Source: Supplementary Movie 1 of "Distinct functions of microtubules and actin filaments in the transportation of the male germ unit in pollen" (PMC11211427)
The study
The authors make fluorescent reporter lines of Arabidopsis thaliana and film living pollen grains and pollen tubes. They test what microtubules and actin filaments each do in moving the male germ unit (the vegetative cell nucleus plus the two sperm cells).

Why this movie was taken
It is part of the basic description of the two cytoskeletons in untreated pollen. The pollen comes from a cross of two marker lines: mCherry-MBD (microtubule-binding domain of MAP4) labels microtubules and Lifeact-mEGFP labels actin filaments. Three panels show the same field: by the tags, left is microtubules (magenta), middle is actin filaments (green), right is the merge. Neither nucleus nor sperm cells are labelled. Confocal imaging of a germinating grain on germination medium; parts of neighbouring grains are also in view. The printed clock runs from 0 to 2340 s (39 min); what 0 s corresponds to and the exact frame interval are not stated for this movie. Scale bar 5 µm.

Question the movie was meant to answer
How are microtubules and actin filaments arranged in a pollen grain, and how does each change, in place and over time, as the grain germinates?

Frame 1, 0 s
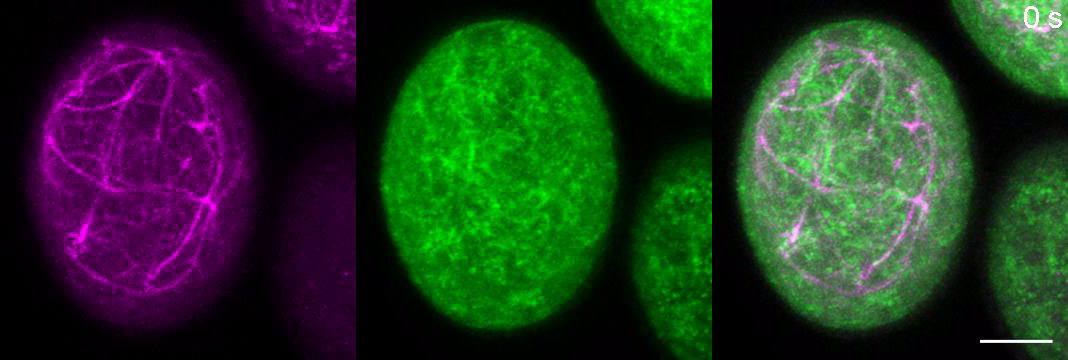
The pollen grain is a vegetative cell enclosing two sperm cells, which with the vegetative nucleus form the male germ unit, unlabelled here. To germinate, this cell must hydrate, choose one site at its surface, soften the wall there and push out a tube. In pollen generally, actin filaments carry secretory vesicles to that site and support tip growth, while microtubules matter less for elongation; their part in moving the germ unit is what the study tests. The movie asks how both networks reorganise during germination.

At 0 s the grain has not visibly polarised: its outline is a smooth oval about 16 by 21 µm, with no bulge. The microtubules already form a sparse cage of long, curved cables, probably bundles, that converge on several bright nodes; whether these are nucleation sites or just crossings cannot be told, and MBD can itself promote bundling. Actin is organised differently, as a dense mesh of short, fine filaments and puncta throughout the grain, with no obvious collar or focus marking a germination site. The two networks mostly do not coincide. The lower neighbouring grain shows Lifeact but almost no MBD, probably because the marker segregates among haploid pollen of the cross.

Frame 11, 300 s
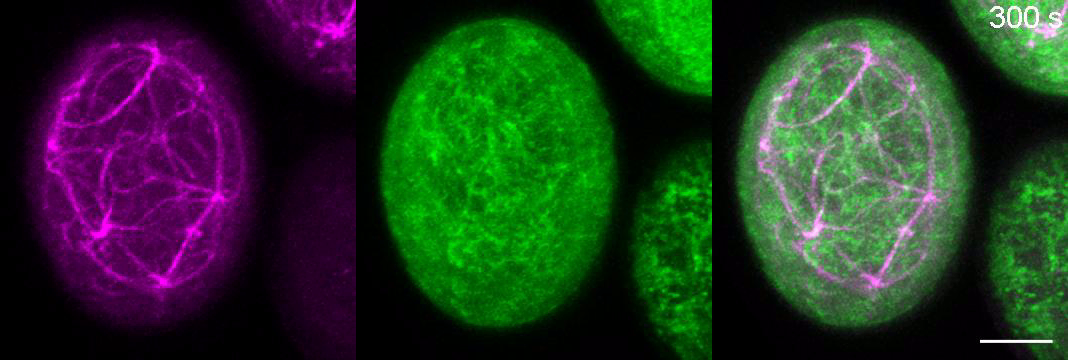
The ungerminated grain is rewiring its microtubule cage around a few lasting nodes, with no sign yet of polarity. The cable that crossed mid-grain to the node on the right flank is still there at 120 s but breaks up over the next minute or so. Cables running lengthwise through the middle and a straight one along the left flank take its place, and by 300 s thinner strands fan from the right-flank node. That node and those near both ends of the grain stay roughly in place, so they are probably anchoring or bundling points rather than chance crossings; nucleation there remains unproven. Cables could be redirected by growth and shrinkage, sliding, or being carried by moving cytoplasm; one-minute sampling cannot separate these.

Actin remains a grain-wide mesh whose fine pattern differs every minute, so its filaments turn over or move faster than the microtubule nodes do. It forms no collar or lasting focus, and the grain's outline has not bulged, so no germination site is evident.

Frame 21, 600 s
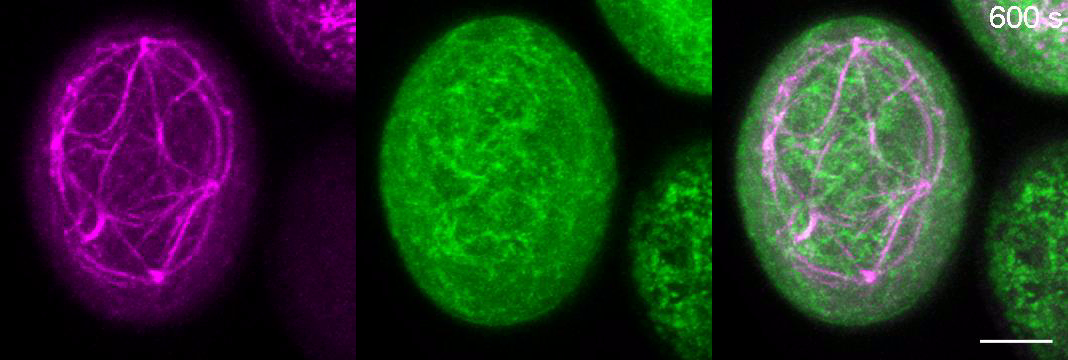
The grain's microtubules are being gathered into fewer, thicker connections while the main nodes persist, still without visible polarity. The mid-grain meeting point of thin strands brightens between about 420 and 480 s into a short, dense bundle, linked lengthwise to the node at the upper end and by a finer strand to the right-flank node. Strands probably zippered together there, by crosslinking proteins or MBD itself, though added polymer is also possible. Meanwhile an arched cable linking the lower-left and right-flank nodes, clear at 360 s, flattens and is lost by 480 s, and several near-parallel strands run from the right-flank node toward the lower grain. The nodes shift by less than about 1 µm, supporting their role as organising points that outlast individual cables.

Actin rearranges faster: filaments briefly curve around rounded gaps at 360 s, perhaps organelles or vacuoles, but that pattern does not last. With no persistent actin focus and no bulge, the germination site remains undeclared.

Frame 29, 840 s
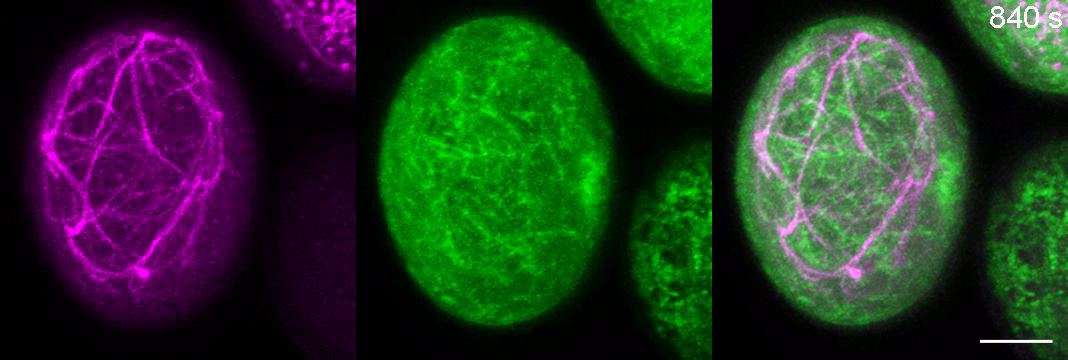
The grain shows its first actin polarity: between 780 and 840 s, Lifeact signal gathers into a patch about 4 µm long at the right-flank cortex, facing the lower neighbour. Longer actin filaments also cross the grain, some running toward that side. In other pollen, actin gathers at the future germination site together with secretory vesicles (PMC7859277), so this is a candidate site. The patch appears in only one frame and the outline has not bulged, so a passing accumulation remains possible.

Microtubules show no matching enrichment, but the cage has begun to drift before the patch appears. From 600 to 840 s its right-side cables, mid-grain bundle and lower node all move about 1 µm toward the opposite flank, while the left-flank node moves about half as far. The two events may share a cause, or be unrelated. The right-flank node loosens from a compact spot into a broader convergence, while the parallel strands joining it to the lower node merge by 660 s into one thick cable, probably by zippering. The main nodes persist, so actin polarises beside a cage that is shifting but not dismantled.

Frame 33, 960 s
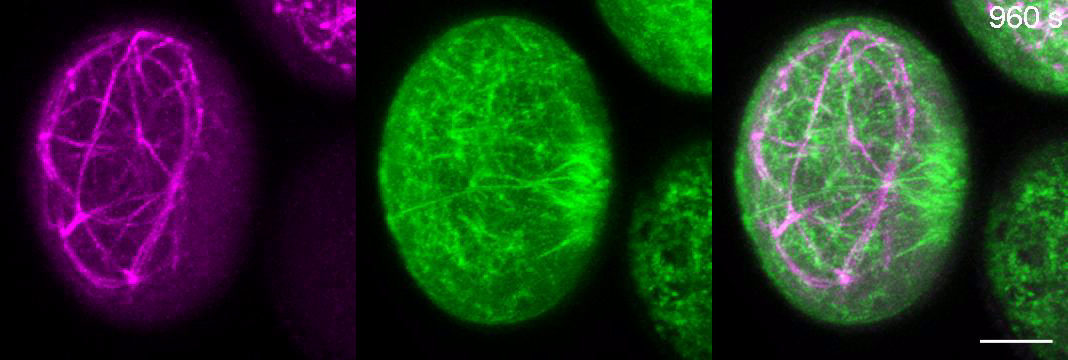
The grain now commits to polarity: the actin patch beside the lower neighbour persists and grows into a brush of filaments, making a passing accumulation unlikely. By 900 s the filaments splay against the right-flank cortex and gather inward into one thick cable that crosses the grain to the opposite cortex. By 960 s that cable has thinned to finer branching strands, while the brush widens to about 7–8 µm. Formins at the plasma membrane probably build the brush and crosslinkers the cable, which could serve as a myosin track for vesicles; neither is labelled here. The cable may have unbundled, lost filaments or partly left the focal plane.

The microtubule cage draws back from this site: its right side shifts inward by roughly 1–2 µm, while its other nodes move less. The actin strands converge beside the right-flank node, so their closeness looks less coincidental, although direct linkage is unproven. Actin or incoming cytoplasm may be pushing or pulling the cage. The outline still shows no bulge, so polarisation precedes visible outgrowth.

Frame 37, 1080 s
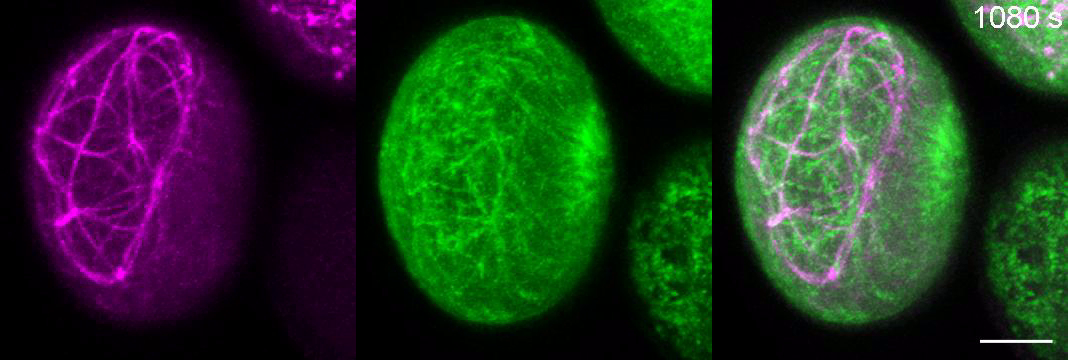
The grain rebuilds its actin patch as a shallower cortical cap and moves it along the flank. By 1020 s the long filaments and cross-grain cable are gone, leaving a hazy band. By 1080 s this tightens into a brighter core of short filaments about 5 µm long, reaching 2–3 µm inward, with its centre about 3 µm nearer the grain's upper end than at 960 s. Fast actin turnover at a membrane domain that can itself drift would explain this: in Arabidopsis pollen, the activators of ROP GTPases form transient patches that can slide sideways before germination (PMC12043234).

The rest of the actin also becomes polarised. From 1020 s distinct filaments crowd into the half opposite the cap and thin out behind it, much as reported in most germinating Arabidopsis grains (PMC4404733).

The microtubule cage retreats another 1.2–1.5 µm on its right side and the lower node about 0.9 µm, but the left flank only about 0.3 µm. So uneven a shift argues against the grain simply rolling. The zone behind the cap, now poor in both cables and filaments, probably fills with vesicle-rich cytoplasm. Because retreat continues after the actin cables vanish, direct force from them looks less likely. The outline still has no clear bulge.

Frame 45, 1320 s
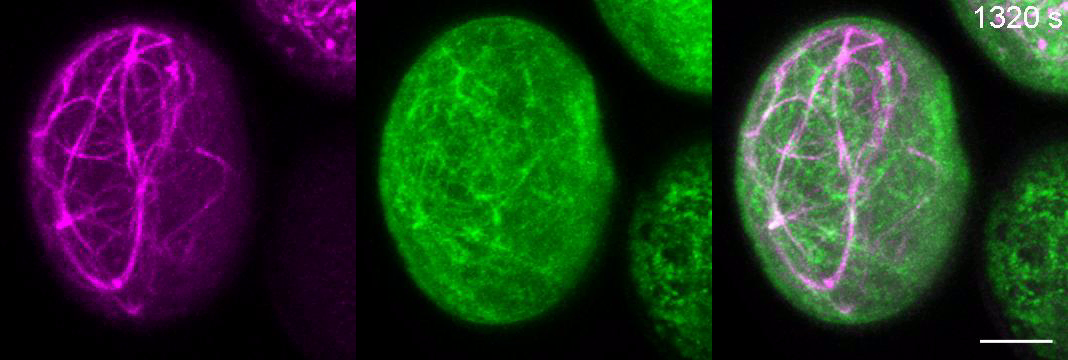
The grain begins to deform at its germination site while the actin there disperses. At 1140 s the cap still bristles with filaments, and by 1200 s its centre has slid roughly 2 µm further toward the upper end. One thick, curved cable then runs from it toward that end, perhaps a transient transport track; it is gone by 1260 s. The remaining signal concentrates near the cap's upper edge, then weakens into a diffuse cortical band by 1320 s. From 1200 s the flank beneath flattens between two slight corners, and by 1260–1320 s it sits about half a micrometre inside its earlier outline, the first lasting outline change. Turgor acting on a soft wall should push it outward, so this inward flattening more likely reflects uneven wall remodelling or local tension; neither is reported here.

Microtubules re-enter the cleared zone. Faint strands near its upper and lower ends at 1140–1200 s are followed by one pointing at the site at 1260 s, and by a bent strand with finer ones at 1320 s, through regrowth or transport into focus. The old right-side cable bows inward another 1–2 µm and joins the mid-grain bundle, probably by zippering, while its upper part frays. Retreat of the main cage therefore does not exclude microtubules from the site.

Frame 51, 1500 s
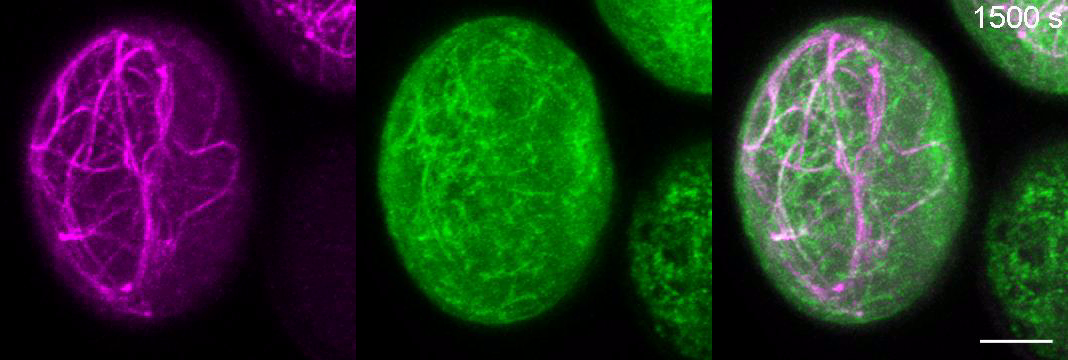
The grain now builds a microtubule bridge to the lower edge of its germination site, close to where actin first gathered, strengthening the earlier case for microtubule re-entry. The isolated bent strand lengthens toward the cortex by 1380 s, links to the cage's right-side cable by 1440 s, and by 1500 s forms a brighter loop that turns just inside the cortex and runs back toward the lower grain. A fainter strand descends to it from above. Stepwise extension and brightening favour polymerisation followed by bundling, although sliding or movement into focus could contribute. The frayed right-side cable compacts again, while the cable joining the two lower nodes thins into finer strands, so the cage is redistributed rather than dismantled.

Actin at the site falls to its weakest since the first patch at 1380–1440 s, then partly recovers by 1500 s as fine filaments and a diffuse patch centred slightly above the loop's outer bend. Longer filaments stay concentrated along the opposite flank. The flattened outline softens slightly, but no tube emerges, so the earlier deformation was not yet outgrowth.

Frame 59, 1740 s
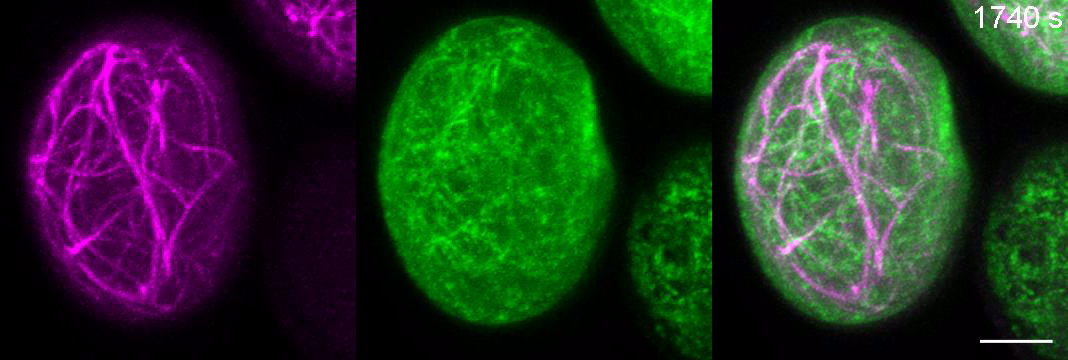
The grain re-forms its actin cap as a thin layer against the cortex while the lower microtubule cage swings back toward the germination site. Actin patches there at 1560–1620 s condense by 1740 s into a band about 5–6 µm long, the strongest cortical enrichment so far. The band lies along a flattened, slightly indented flank that ends in a corner from 1680 s, and the indentation deepens as the actin returns. Recurring deformation at the actin-rich site suggests that the wall or cortex there differs from its surroundings, but no tube emerges.

Microtubules stay engaged with the lower edge of the site: the rounded loop tightens into a pointed V whose arms meet just inside the cortex near the corner, and arched strands now run from the upper end along this flank. The main lengthwise cable straightens, mostly after 1620 s, into one thick bundle from the upper node; its lower part swings 1–2 µm toward the germination side. Zippering and tension, perhaps from motors, could do this. The neighbouring right-side cable does not come back: it shortens into a splayed, partly detached bundle and stays deep in the grain. Retreat was therefore reversed only in the lower cage and by new strands, which weakens the idea of steady displacement of the whole cage.

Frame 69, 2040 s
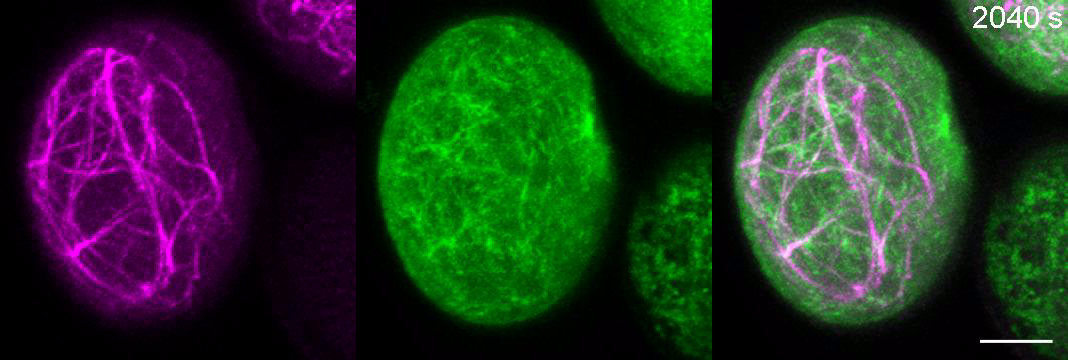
The grain runs its actin cap through another cycle while its microtubules consolidate into one continuous cable alongside the germination site. The cortical band stays strong to 1800 s, halves by 1860 s and falls to about a third at 1920 s, though some enrichment remains; a thin patch returns at 1980 s and sharpens by 2040 s around a bright focus only about 2 µm long. Reassembly on the same flank supports a lasting, perhaps ROP-marked, membrane domain that repeatedly recruits actin through formins, although focus drift could add to the dimming. The patch no longer slides along the flank as it did earlier.

The faint arched microtubules thicken and by 1920 s meet the V's tip in a bright new node, probably by zippering plus added polymer. By 2040 s the arch's upper end joins the once-detached right-side bundle, while the node has loosened and the lower arm frays, leaving the cable slightly farther from the cortex. Because microtubules persist as the cap weakens, their arrangement does not need continuous dense actin there. The flank's indentation deepens until about 1860 s and then eases by roughly a third of a micrometre by 2040 s, with no tube.

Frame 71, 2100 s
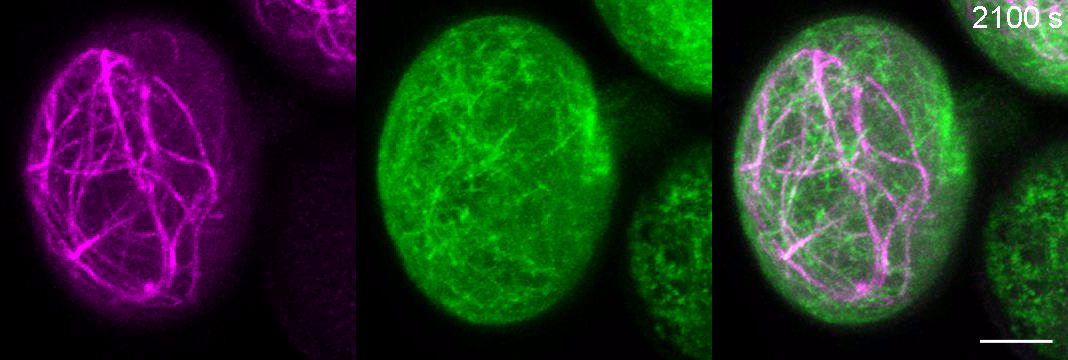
The grain extends its actin cap again and the flank beneath it starts to push outward, perhaps the start of tube emergence. The roughly 2 µm focus lengthens toward the lower end into an irregular cap about 5 µm long, and the flank, indented until now, moves out by more than half a micrometre to just beyond its original outline. Outside it, a dim, faintly streaked haze, clear in Lifeact and only just visible in MBD, reaches about 4 µm into the gap between the neighbouring grains. A tube emerging above or below the focal plane, or part-way through the scan, would look this way, but leaked cytoplasm is also possible; no clear wall or tip is resolved. Two new straight actin filaments point obliquely toward the cap, one nearly touching it, and could serve as delivery tracks.

Microtubules do not obviously cross the site. The cable beside it stays continuous, shifting inward by less than 0.5 µm, while its lower arm re-forms as longer strands toward the lower end and short stubs project toward the cortex, probably through regrowth. If this is emergence, actin recovery accompanies it without microtubules visibly leading.

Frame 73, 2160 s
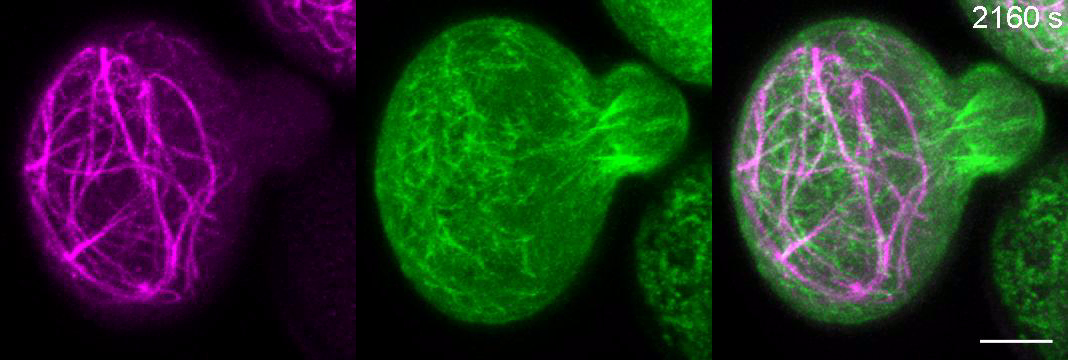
The grain germinates: within one 60 s interval a rounded, sharply bounded bulge about 6 µm long and 8 µm wide pushes out at the actin-marked flank. It presses the upper neighbour back by nearly a micrometre. This makes leaked cytoplasm an unlikely source of the 2100 s haze, which was probably the bulge starting out of focus. So sudden and forceful an emergence after about 20 min of actin cycling suggests a weakened wall yielding to turgor, with vesicles then supplying new membrane and wall. The grain keeps its size, so it has not burst. In another study of Arabidopsis pollen the first bulge swelled over about 12 min (PMC4404733), so this one is fast.

The cortical actin cap gives way to thick bundles running from the grain through the neck and fanning into the bulge, brightest along the neck's lower side. These probably guide cytoplasm and vesicles outward, although flow may also have aligned them. The bulge's apex has only a thin cortical rim.

Microtubules do not enter: the bulge holds only diffuse MBD, probably unbound reporter. The cable beside the neck smooths but barely moves, so initial outgrowth is accompanied by actin reorganisation without visible microtubule invasion.

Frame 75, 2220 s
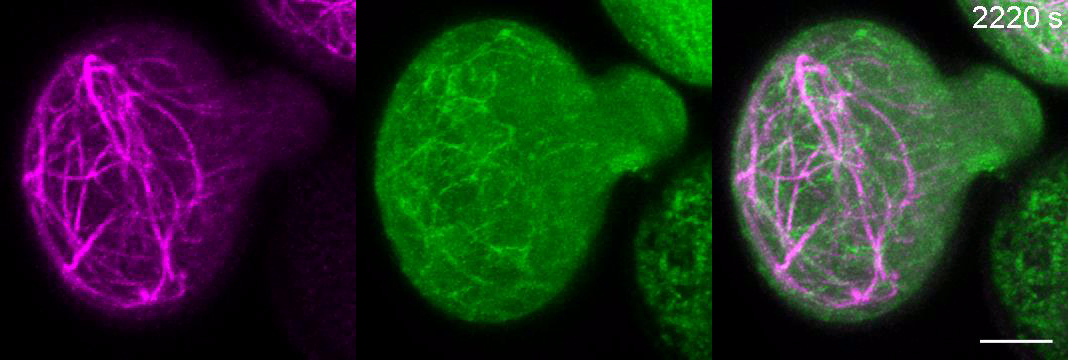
The newly germinated grain stops its outgrowth and takes apart the actin bundles that had filled the bulge. The apex does not advance; instead the bulge narrows from about 8 to 7.3 µm, the neck tightens by a similar amount and the grain's own outline loses about 2% of its area, as if turgor had eased after the sudden release, although a focal shift may contribute. The rapid emergence has therefore not become steady tip growth. Of the actin fan, only a dimmer patch at the neck's lower corner and a few faint strands toward the grain remain. Severing or unbundling by calcium-responsive proteins could do this. Fine filaments persist in the grain's far half, so the loss is mainly local. Without a dense apical array, the early bulge fits turgor-driven yielding better than organised tip growth.

The microtubule cage recoils roughly 1 µm from the site at its upper node and right-side cable, and the main lengthwise bundle splays. Meanwhile, faint strands extend from the cage toward the neck, one group from the upper end and another beside the right-side cable. They probably regrow or are drawn out by cytoplasm moving toward the bulge, but none clearly enters it.

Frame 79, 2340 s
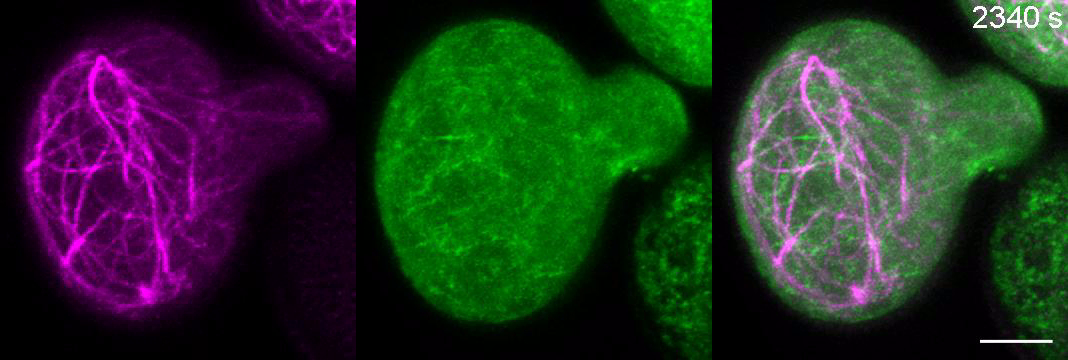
The grain now extends microtubules into its new bulge, two to three minutes after emergence. Faint strands from the upper end of the grain converge on the neck by 2280 s, and a barely visible curved one may already lie inside the bulge. By 2340 s fine ones clearly run through the neck, one reaching close to the apex and another arching along the bulge's upper side. They probably polymerised inward or were carried by cytoplasm. The apex does not measurably advance, so this entry accompanies neither initial outgrowth nor renewed elongation. It could prepare a route for the germ unit, which is unlabelled here and in other Arabidopsis pollen enters only after rapid tip growth has begun (PMC4404733).

The main cage stays in the grain: its upper node shifts just under 1 µm toward the germination side, while the cable beside the neck straightens and loses its link to the lower node.

Actin briefly rebuilds a bright bundle at the neck's lower corner at 2280 s, then weakens to a patch. The grain's longer filaments give way to a finer mesh that also fills the bulge, through turnover or perhaps focus drift. Actin therefore marked the site first; microtubules entered the outgrowth afterward.

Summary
The pollen grain germinates by polarising actin on one flank while keeping a cage of microtubule cables inside. From 0 to about 600 s it is unpolarised: the cables rearrange between lasting nodes, and actin forms a fine mesh that changes every minute. From 600 to 840 s the cage drifts about 1 µm toward the opposite flank. By 840 s actin gathers at the cortex facing the lower neighbour, and by 900–960 s it forms a brush there. The adjacent cage withdraws fastest from about 840 to 1080 s, while the actin patch slides roughly 4 µm along the flank by 1140 s and the remaining filaments crowd into the opposite half. From 1200 s the flank flattens. To 2100 s the actin cap weakens and re-forms on the same flank, suggesting a lasting membrane domain. Microtubules return, forming a loop by 1500 s and a continuous cable beside the site by 2040 s; the old right-side cable stays back. Between 2100 and 2160 s a bulge about 6 µm long emerges, probably as weakened wall yields to turgor, and actin bundles run into it. By 2220 s bulge and grain shrink slightly and the bundles disassemble. Fine microtubules clearly enter by 2340 s, leaving the main cage in the grain.

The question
The movie answers this partly. Arrangement is clear: microtubules form sparse, long cables meeting at nodes, while actin forms a dense, grain-wide fine mesh (0 s). The order of change is also clear for this grain. A small cage drift comes first. Actin marks the flank about 22 min before emergence (840 s), initially some 4 µm from the centre of the later bulge, persists there at varying strength, and fills the bulge first (2160 s). Microtubules withdraw, re-engage the lower edge of the site (1500–2040 s), and clearly enter only after emergence (2340 s). In two other untreated grains of this study, actin also gathered and faded before a tube appeared nearby, and microtubules lined the tube only minutes after it emerged. One-minute sampling and possible focus drift limit detail. The movie cannot show whether either network is required, how microtubules contact the unlabelled germ unit, or what happens during sustained tube growth.

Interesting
First, the actin cap moves and cycles on one flank, falling to about a quarter of its earlier strength at 1440 s and a third at 1920 s, and returning each time. ROP activators in Arabidopsis pollen form transient patches that fade, return and slide sideways within about 15 min of germination (PMC12043234), so a drifting ROP domain could be repeatedly recruiting formins. The recurrence is fairly certain, its cause and regularity are not. Image an active-ROP sensor with Lifeact in fast z-stacks, then inhibit formins.

Second, filaments and cables both thin out behind the cap from 1020 s, as actin crowds into the far half. Far-side actin preceded germination in 35 of 38 grains in earlier work, and vesicles gathered beneath the future site (PMC4404733). Accumulating vesicles may displace both networks; the clearing is well supported, its cause is a guess. Add a vesicle marker, and check cable and node behaviour with a tubulin reporter, since MBD may promote bundling.

Third, the bulge appears within 60 s, pushes a neighbouring grain, then stalls as bulge and grain shrink by a few per cent. Emergence may be a turgor-driven release, with organised tip growth established later. My confidence is moderate, because growth out of focus may have begun by 2100 s and a focal change could mimic shrinkage. Test it with faster volumetric imaging, osmotic shifts and actin inhibition just before emergence, alongside wall-pectin labelling.

